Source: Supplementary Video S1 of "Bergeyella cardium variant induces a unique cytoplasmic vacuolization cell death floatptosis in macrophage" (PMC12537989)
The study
The authors work with two colony types of Bergeyella cardium, a bacterium isolated from a patient with infective endocarditis: the original strain (BC) and a variant (BCV). They infect mouse macrophages with them and study how the host cells respond.

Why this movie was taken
It is the live-cell record of wild-type mouse bone marrow-derived macrophages (BMDMs) exposed to BCV at 200 bacteria per cell (200 MOI). The supplement gives a treatment time of 40 h. Two panels, labelled #1 and #2, sit side by side; they appear to be two fields or examples of the same condition, but this is not stated. Cells are shown in greyscale, apparently transmitted light. Propidium iodide (PI, red) labels DNA in dead cells with permeable plasma membranes. No uninfected or BC-infected panel is shown. No clock or scale bar is visible in the frames supplied, and the frame interval and exact start time are not given. The first and last usable frames look the same, so the footage may repeat or return to its start.

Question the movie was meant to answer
How do the shape and internal appearance of macrophages change over time with BCV, if at all, and does the plasma membrane become permeable to PI, and when?

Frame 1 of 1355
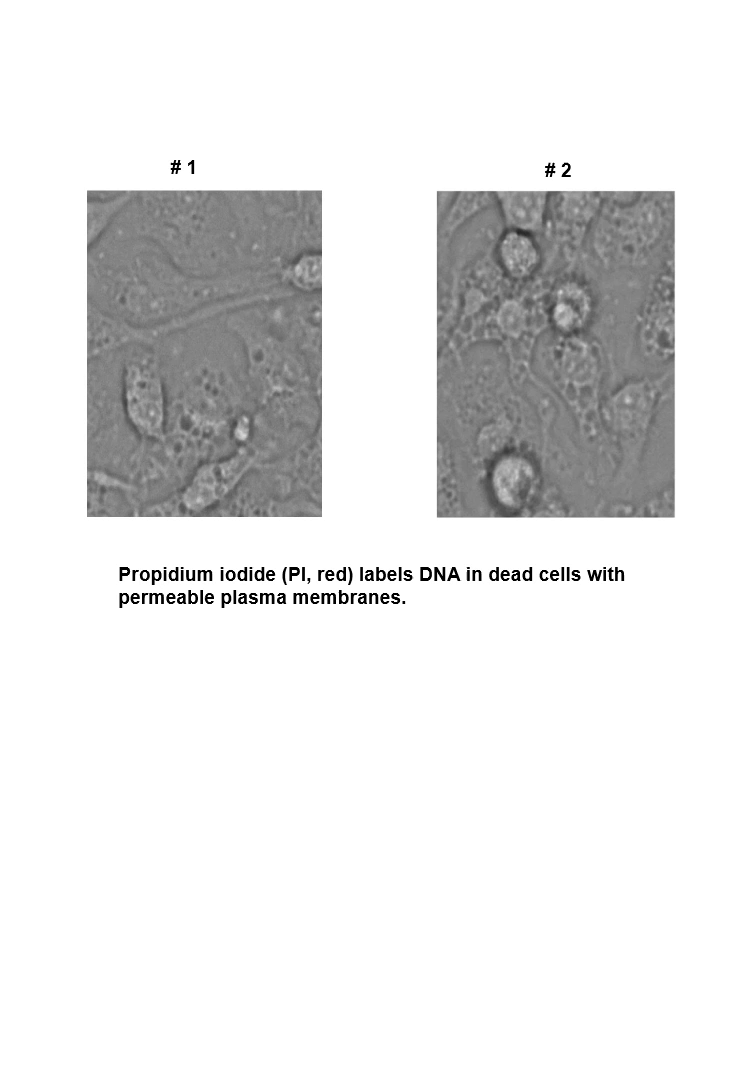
Bone marrow-derived macrophages are professional phagocytes: they spread on the dish by actin-driven lamellae, take in bacteria and fluid, and pass them through phagosomes and macropinosomes to acidic lysosomes for digestion. Their surface and endosomal receptors also sense bacterial products and can trigger inflammation or cell death. Here a very heavy load of BCV, 200 bacteria per cell, tests whether the macrophages can cope. PI reports one specific failure: it is excluded by an intact plasma membrane and becomes bright on nucleic acid once that membrane is breached.

At this point no cell in either field shows PI signal, so the macrophages still appear to be keeping the dye out. Many are broadly flattened, with thin, smooth margins and long processes, which indicates adhesion and a working cytoskeleton. Round vacuoles already crowd the cell bodies, most densely in several cells of #2. They are probably swollen endosomes, macropinosomes or phagosomes, although lipid droplets or dilated ER could look similar without a compartment marker. Several compact, refractile cells, mainly in #2, have rounded up; they may be stressed, loosely attached or early in dying, but they lack PI. Without an uninfected panel or a known start time, the vacuoles cannot yet be attributed to BCV, and individual bacteria cannot be identified with confidence.

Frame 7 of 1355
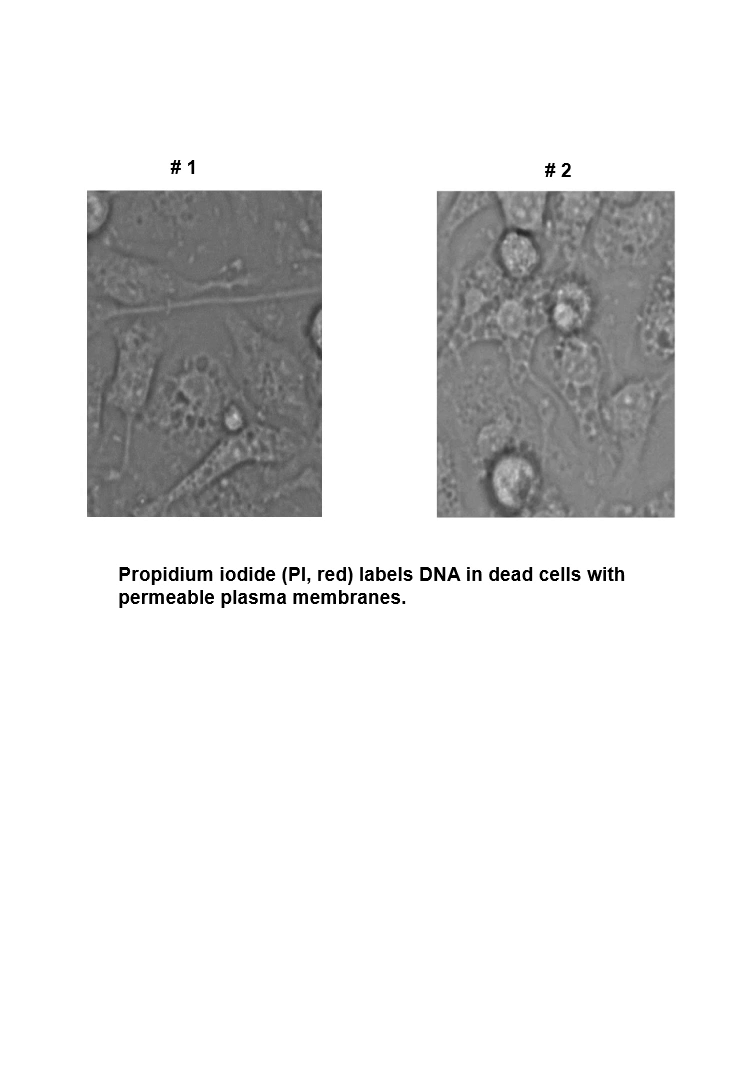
The macrophages in #1 are still alive enough to remodel, and none takes up PI. The compact cell near the bottom has drawn out into a long, tapered body packed with vacuoles. The narrow cell to the left has flattened and trails a thin process, perhaps a retraction fibre left as its rear pulled in. Both changes imply working actomyosin and adhesion turnover. In the central cell, vacuoles now ring what is probably the nucleus, as expected if endosomes or macropinosomes gather and fuse around the cell centre, although cell spreading or a focus shift could also expose them. The small refractile body beside it persists without PI, so it may be a cell fragment or a shrunken cell.

So much change in six frames suggests long intervals or a cut in the footage, so no rate can be assigned. The cells in #2 are unchanged even in fine detail, which suggests a held image rather than quiescent cells.

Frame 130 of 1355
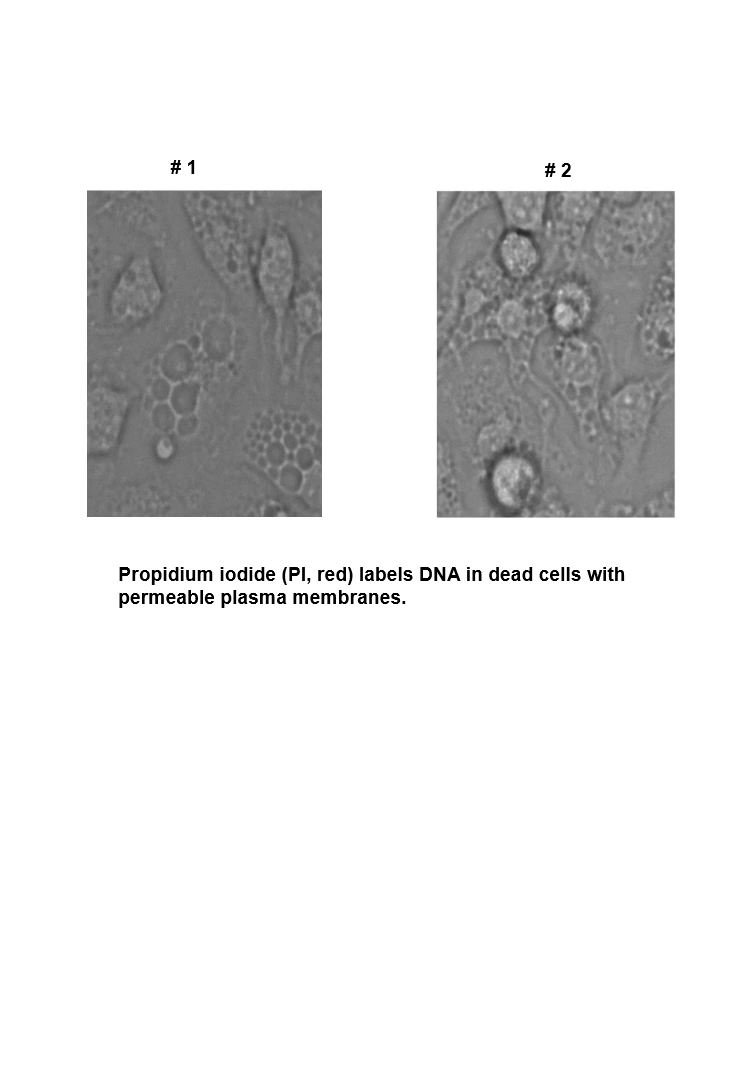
The vacuolated macrophages in #1 are shifting from many small vacuoles to fewer, much larger ones while still excluding PI. The central cell, followed by the refractile body that stays beside it, ends with a chain of large compartments pressed into polygons. Its lower-right neighbour has also become packed with vacuoles of mixed sizes.

Fewer but larger compartments suggest fusion plus fluid influx, although no single merger can be resolved. Their pale, smooth contents make lipid droplets less likely than swollen macropinosomes or endolysosomes. In other cells, blocking PIKfyve, which helps endolysosomes shed membrane and shrink, gives a similar picture, as does runaway macropinocytosis; whether BCV does either is a guess.

Swelling is uneven: nearby macrophages keep moving and reshaping, with only fine vacuoles in some. Severe vacuolation therefore does not yet mean membrane rupture. The cells in #2 remain unchanged, consistent with a held image.

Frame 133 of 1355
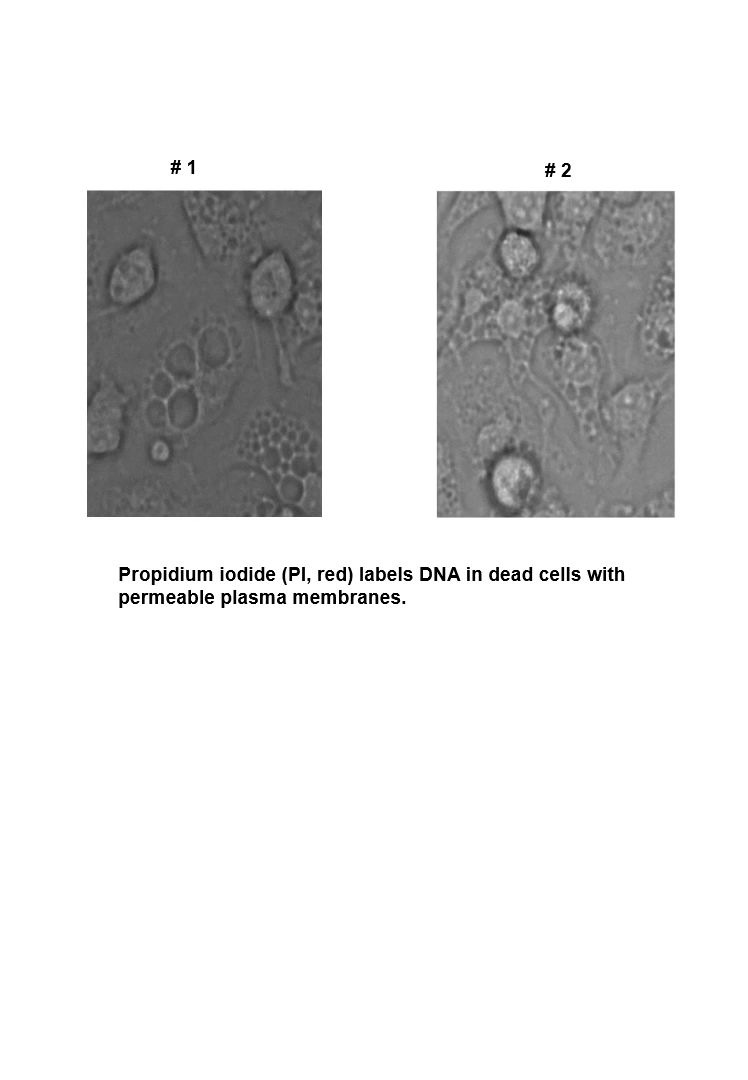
The central macrophage in #1 is probably still fusing its vacuoles. The two adjoining compartments nearest the refractile body are replaced by one of roughly their combined area, and a small vacuole wedged between the upper large ones is gone. This is the best candidate merger so far, though the membrane joining itself was not caught, and collapse of one compartment with swelling of its neighbour could look similar. The other large vacuoles persist, and the lower-right cell keeps its packed, mixed-size cluster.

The two less vacuolated cells above it contract into compact ovals. The right-hand one shortens and leaves thin strands below, probably retraction fibres still stuck to the dish. Actomyosin contraction with partial loss of adhesion would do this, in migration or as early stress; the darker rims may be partly focus or illumination. None takes up PI, so neither swelling nor rounding has yet brought detectable membrane rupture. The cells in #2 remain unchanged.

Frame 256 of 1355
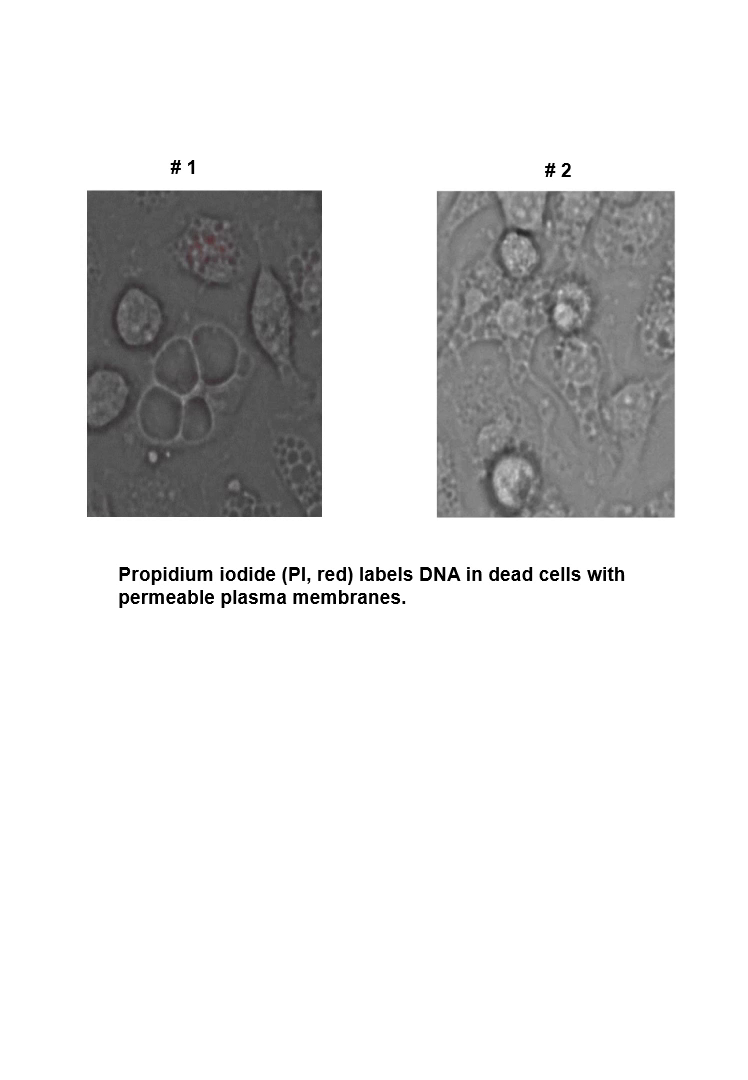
The top macrophage in #1 gives the first PI signal, but it does not yet look like a cell that has lost its membrane barrier. The vacuolated cell gathers into a compact, rounded cluster, and from about frame 244 faint PI spots appear near its centre, without a filled nucleus. The spots coincide with dark vacuoles; the overlay shows PI only where it outshines the grey image, so a weak, diffuse signal would look patchy like this. A slight leak, swallowed PI-stained material or autofluorescence could each cause it.

The central macrophage continues to swell but excludes PI. Its five main vacuoles become four by fusion of the smaller left-hand pair near frame 172, then most of these enlarge by fluid gain, leaving cytoplasm as thin septa and a shrinking side pocket. Swelling on this scale is therefore compatible with an intact plasma membrane.

The right-hand oval cell re-extends into a spindle, so its earlier contraction was reversible and better fits motility than commitment to death. A long, thin macrophage also migrates through the gap between these cells. #2 remains unchanged.

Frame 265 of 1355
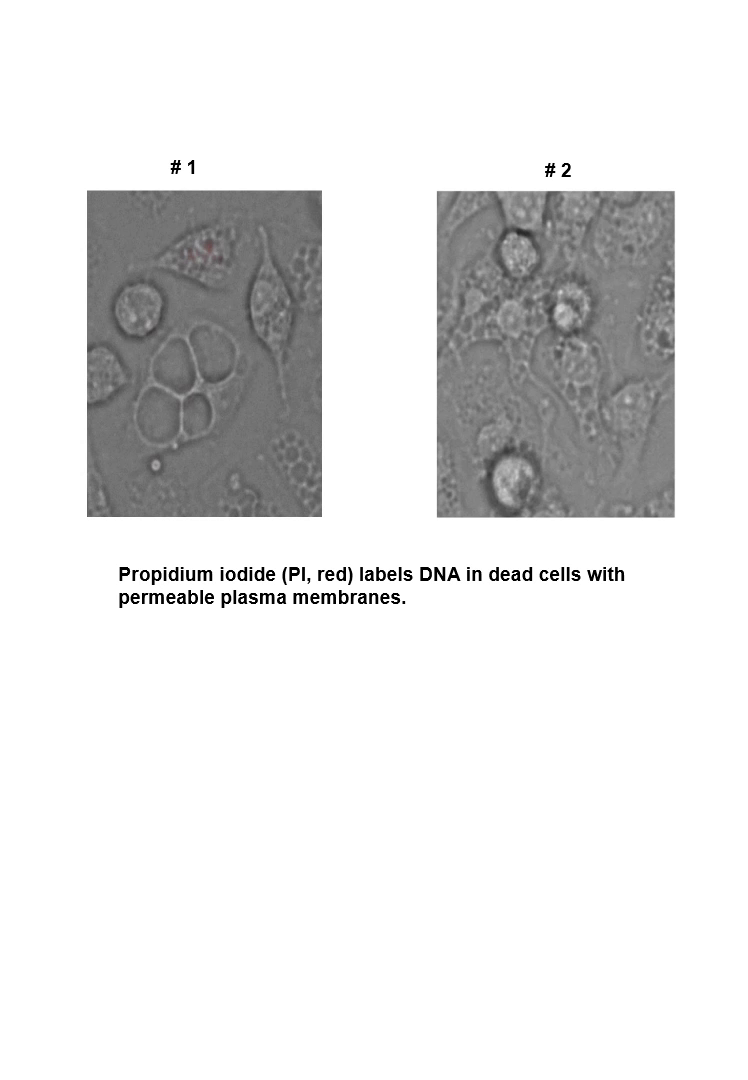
The top macrophage in #1 behaves like a living cell despite its weak PI signal. It changes from a rounded cluster into a tapered cell with a process on its left, which takes working actin and adhesion. Its PI does not build into a filled nucleus: it stays as spots over the small dark vacuoles around the cell centre, then fewer of them. Because weak PI shows only where the grey image is darker, the spots need not be stained vacuole contents. They could mark a low, diffuse signal from autofluorescence, engulfed PI-stained material or a slight leak; a lasting breach should stain the nucleus brightly.

The spindle cell beside it stretches further, with long processes and clearer vacuoles, while the left-hand cell rounds up without PI. The central macrophage keeps its four giant vacuoles and excludes PI; with no further merger in this short step, its swelling seems to pause. #2 is unchanged.

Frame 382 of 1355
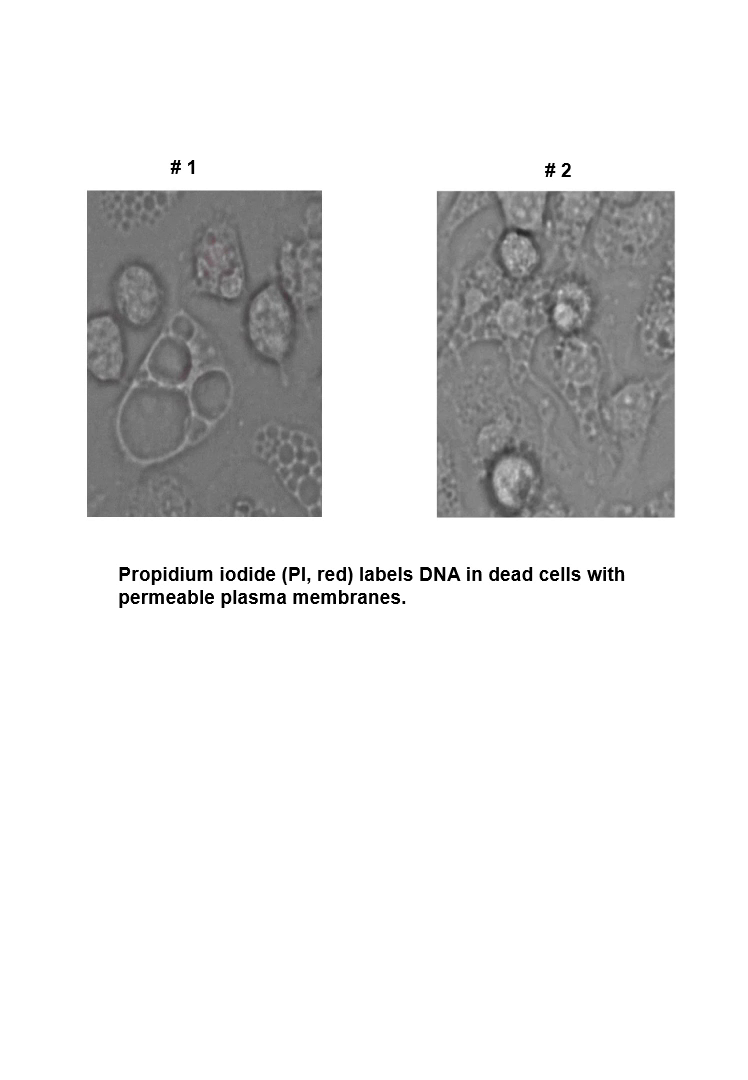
The central macrophage in #1 resumes fusing its vacuoles after the pause. Its four compartments first gain about 15% in combined area by frame 337, so fluid is still entering. By frame 343 the two left-hand ones have lost the septum between them and become one of almost exactly their summed area, so fusion itself explains that step. The product is first elongated, then rounder as membrane tension and internal fluid pressure probably reshape it. Small vacuoles also appear in the side cytoplasm. The cell draws into a tapered outline and still excludes PI. The refractile body beside it docks on the cell margin near frame 277, turns pale among small vesicles, and is gone by 298; uptake or breakup at the surface fits, though engulfment itself is not resolved.

The top macrophage keeps changing shape, but its patchy PI fades, strengthens near the cell centre, then weakens. That is unlike steady digestion or a lasting breach. When it is strongest, PI also appears in the dark rims between intact neighbours, so part of the fluctuation is display background. The spindle cell retracts its processes into an oval without PI, again showing reversible contraction. #2 is unchanged.

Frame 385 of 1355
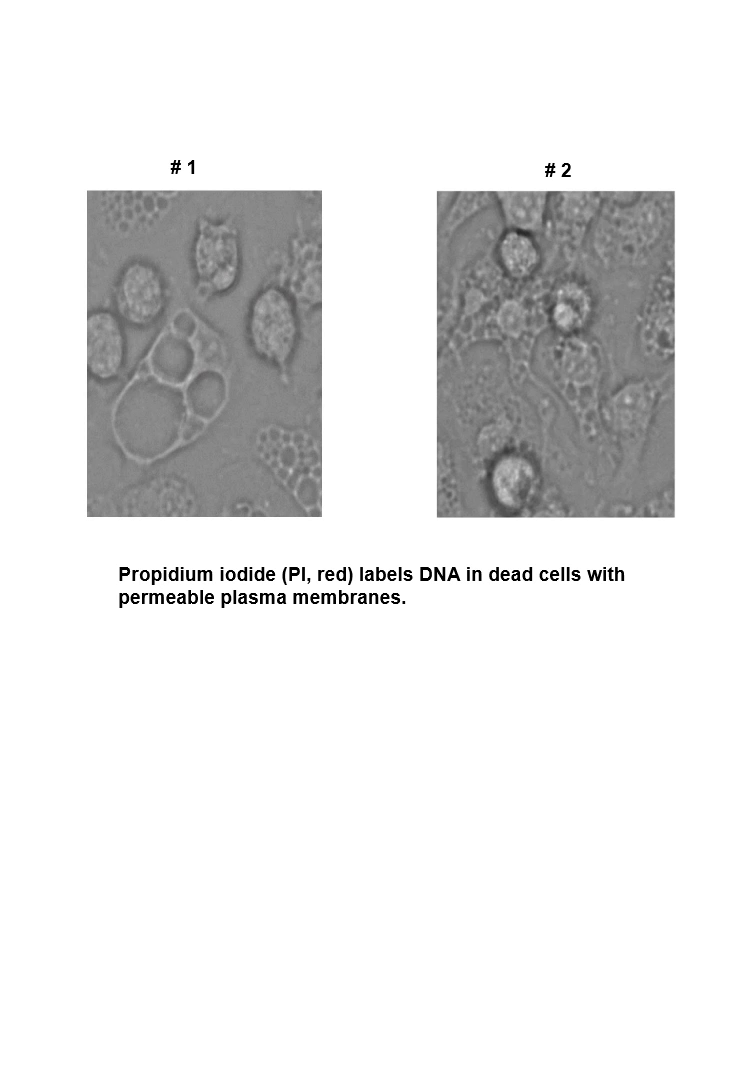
The top macrophage in #1 is still shaping its own surface, which argues against death at this point. It narrows into a compact body with two short projections at its upper end and a small protrusion below, probably through cortical contraction and local actin remodelling. Its patchy PI disappears completely in this short step, together with a faint speck beside the central cell's upper vacuole. The transmitted image brightens sharply at the same moment, and weak PI is visible only where it outshines the grey, so the joint loss is better explained by display than by digestion or membrane resealing in two cells at once.

The central macrophage keeps its three largest vacuoles and the smaller one at its tip, without another merger. Its outline shifts only slightly around them, so the last fusion product is stable for now. The neighbouring ovals stay contracted without PI, and #2 is unchanged.

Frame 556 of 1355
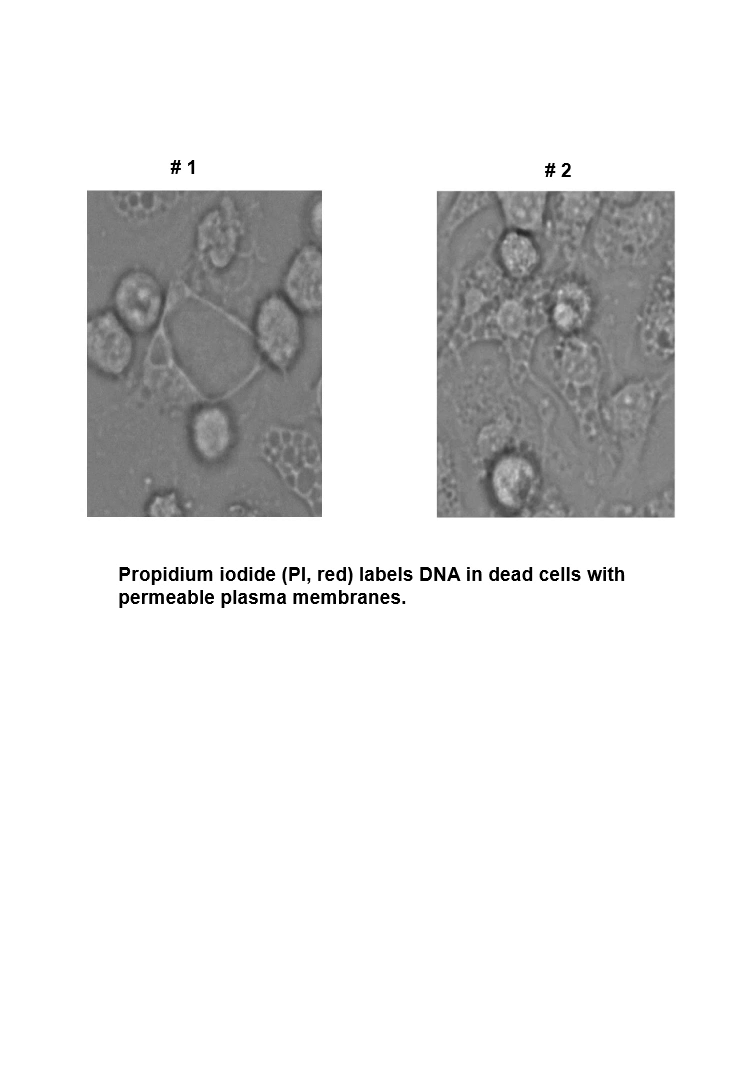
The central macrophage in #1 consolidates almost all its vacuoles into one giant compartment without taking up PI. After a slow phase of reshaping, two right-hand vacuoles merge near frame 508, leaving two large compartments, and the septum between those disappears near 535. The total vacuole area does not rise across these mergers, so fusion explains the giant compartment better than fresh fluid influx. Cytoplasm is pushed into a granular pocket at the lower left, and straight, thin margins suggest a membrane and cortex stretched between attachment points.

The top macrophage rounds, regains faint patchy PI and, near frame 493, throws out a ring of bleb-like bulges, probably as its cortex detaches or weakens. It then becomes a smaller, pale, ragged body with thin strands, and PI fades again. Its active remodelling has stopped; collapse after membrane damage is plausible, but without a persistently stained nucleus it is unproven.

A rounded, PI-negative cell enters from the lower right and roams along the lower side of the central cell, touching it repeatedly, by crawling or drifting. #2 is unchanged.

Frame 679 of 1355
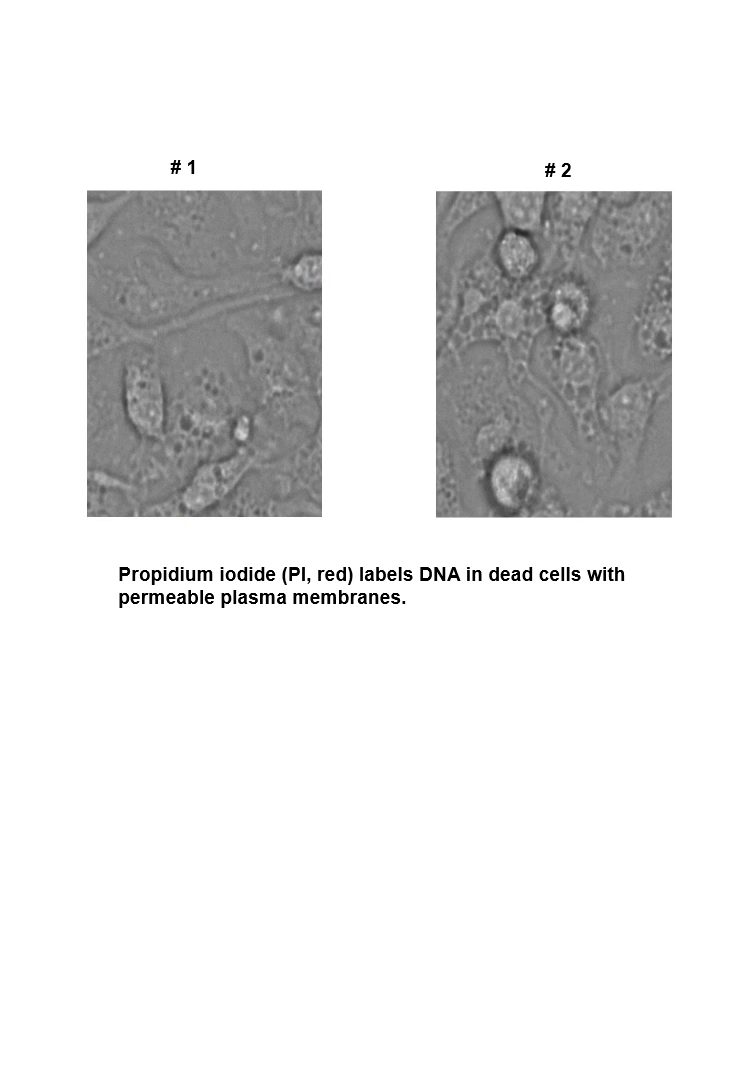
Several macrophages in #1 lose their plasma membrane barrier before the footage restarts. The rounded cell at the central cell's upper left fails first: near frame 565 it abruptly turns pale and granular and takes up PI. The ragged cell at the bottom and a blebbing cell at the right edge stain near 595–598. Within the collapsed top cell a small, bright, compact body forms by 583 and becomes strongly and persistently PI-positive by 610, probably its condensed nucleus, which confirms its death. The weaker signals come and go together, so the PI display varies between frames.

The central macrophage excludes PI throughout, yet its giant vacuole does not simply keep growing: it loses roughly a quarter of its area by the end, while small vacuoles reappear in its side cytoplasm. Fluid is probably leaving or membrane being retrieved, so a living cell can partly reverse the swelling. Extreme swelling therefore does not by itself cause rupture; in this field, cells without giant vacuoles fail first.

The current frame returns to the spread, PI-free cells of the opening, so this is a replay, not recovery. #2 remains unchanged and gives no evidence on timing.

